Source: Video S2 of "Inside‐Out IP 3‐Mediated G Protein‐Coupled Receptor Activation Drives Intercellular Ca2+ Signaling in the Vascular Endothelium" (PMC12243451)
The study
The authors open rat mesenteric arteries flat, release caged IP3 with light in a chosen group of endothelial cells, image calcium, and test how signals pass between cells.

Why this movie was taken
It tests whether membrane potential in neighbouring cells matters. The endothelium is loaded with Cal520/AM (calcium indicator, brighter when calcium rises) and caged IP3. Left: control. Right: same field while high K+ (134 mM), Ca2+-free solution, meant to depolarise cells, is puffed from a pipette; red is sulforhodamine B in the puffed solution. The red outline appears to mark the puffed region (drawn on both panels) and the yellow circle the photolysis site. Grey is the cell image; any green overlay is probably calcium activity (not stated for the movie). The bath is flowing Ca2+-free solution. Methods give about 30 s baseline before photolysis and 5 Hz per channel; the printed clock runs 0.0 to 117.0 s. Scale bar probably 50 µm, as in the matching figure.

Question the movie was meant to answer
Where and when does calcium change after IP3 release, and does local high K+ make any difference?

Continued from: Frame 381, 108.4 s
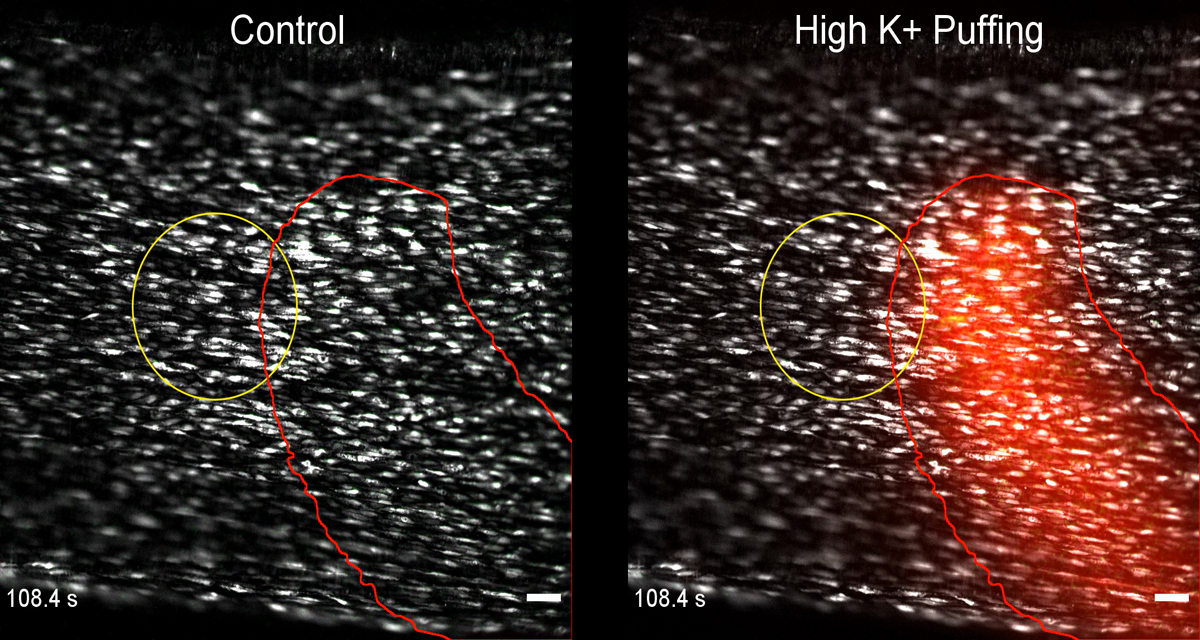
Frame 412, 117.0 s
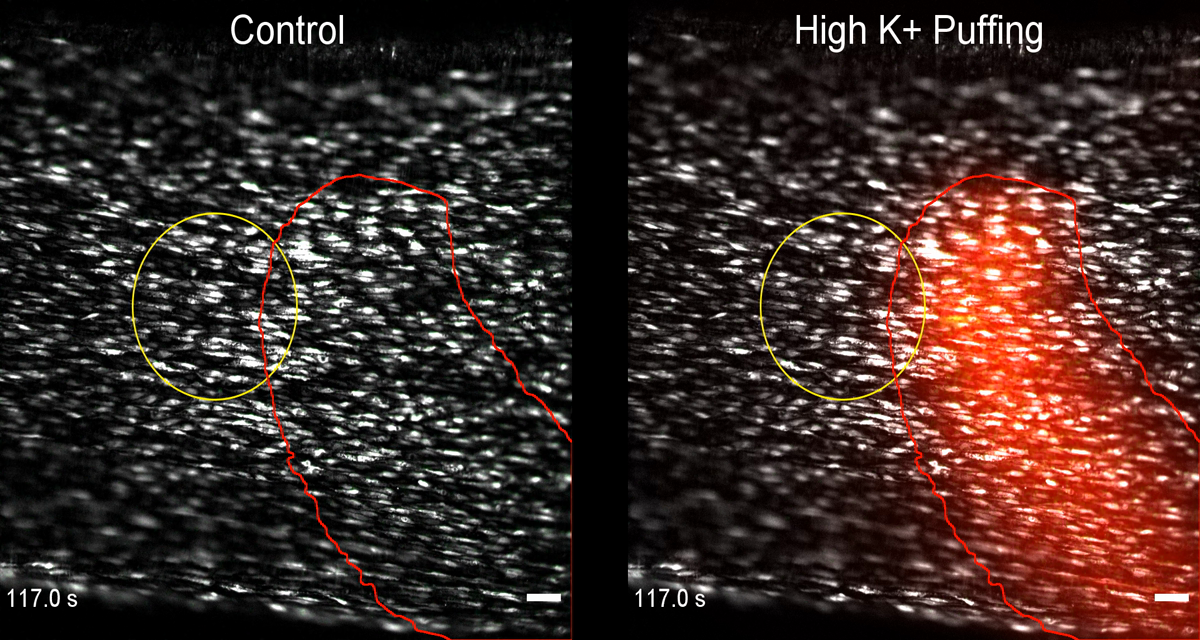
The endothelium ends the movie at rest except for the second puffed cell beside the circle, which keeps its Cal520 activity from about 107 to 117.0 s. Its level is a steady plateau, unlike the 1 to 2 s spikes of the oscillating cells, so a single release followed by pumping is unlikely. Slow Ca2+ clearance in a poorly regulated cell would fit, as would fused repeat releases or a small focus shift. No wave starts from it. The same site was faintly active in control before uncaging, so it cannot be credited to high K+. Control cells show only the faint edge overlay, still without whole-cell filling.

Over the whole run, IP3 evoked release in the circle and well beyond it, repeated releases in single cells at lengthening intervals, and recovery of most cells over about 30 s in both conditions. Puffed cells responded as far out as in control but recovered a little more slowly. High K+ therefore neither blocked the spread nor stopped oscillation, which fits store release that needs neither membrane voltage nor outside Ca2+. Depolarisation was not measured, and one pair of runs cannot exclude a smaller effect. Video S3, where blocking Gq/11 confines the response, points instead to a messenger acting on neighbours' receptors.

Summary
Endothelial cells lining an artery form a sheet coupled by gap junctions. IP3 opens channels on the endoplasmic reticulum and, with almost no Ca2+ outside, the rise should come mainly from stores. Both runs were quiet for about 29 s, apart from isolated small signals, and high K+ evoked no clear response. Between 28.6 and 29.0 s on the clock, cells in the circle and about 70 to 180 µm beyond it raised Ca2+, and more joined by 29.8 s, mainly toward the out-of-focus edge beside the outline. Frames taken during uncaging may be missing, so the speed of spread is uncertain. Outlying activity weakened first, while cells in and beside the circle stayed active at 33.2 s. Single cells then released again and again, for about 1.5 s at a time, at intervals that grew from a few seconds to about 10 s, without a travelling front. Most cells were at rest by 56 to 59 s. A few kept oscillating: one in control to about 76 s and one puffed cell to about 104 s. A neighbouring puffed cell was then active from about 106 s to the end.

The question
The movie answers this partly. Where is fairly clear: Ca2+ rises in the circle and surrounding cells (29.0 to 29.8 s), persists around the source (33.2, 40.4 s), and fades to scattered repeating cells (49.0 s). High K+ does not block the spread. In the outlined region some 60 to 130 µm beyond the circle, about half the area is active at first in both runs, even though the unpuffed side responds less in the high K+ run. Puffed cells also go on oscillating. Their recovery is modestly slower: beside the circle they keep about 55% of their early signal at 36.4 s, against 43% in control. A large requirement for neighbour polarisation therefore looks unlikely. A smaller effect remains possible because voltage was not measured, sulforhodamine B hides weak signals, and this is one pair of runs. Stray uncaging is an unlikely main cause: Video S1 shows light confined to the circle, and in Video S3 blocking Gq/11 keeps the response close to it. That points to an extracellular messenger acting on neighbours' receptors, though this movie does not show one.

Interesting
1. Late releases are mostly repeats. Outside the circle and puff, 86 of 91 control cells and 75 of 83 high K+ cells that released after about 37 s had already responded at the start. IP3-driven oscillation, slowing as IP3 falls, would explain this; IP3-mediated oscillations follow a wave in cultured corneal endothelium too (PMC6409003). Quite sure of the repeats. Timing matches between runs are no better than chance across the sheet. Test with repeated uncaging, single-cell traces and blocking store refilling.

2. Puffed cells beside the circle recover more slowly, and one releases at about 49, 55, 61, 67, 72, 79, 88 and 103 s. If K+ replaced Na+ in the puffed solution, weaker Na+/Ca2+ exchange could slow clearance; depolarisation would act the same way. Moderate confidence for the oscillating cell, lower for slow recovery, since the overlay drifts under the dye. Test with normal-K+ and matched-Na+ puffs.

3. The response reaches unequally far, least toward the plume's far end and most toward the out-of-focus edge beside the outline, in both runs. Uneven loading, light position or messenger release could cause it. Test by moving the photolysis site, reversing bath flow and blocking Gq/11 during the puff.

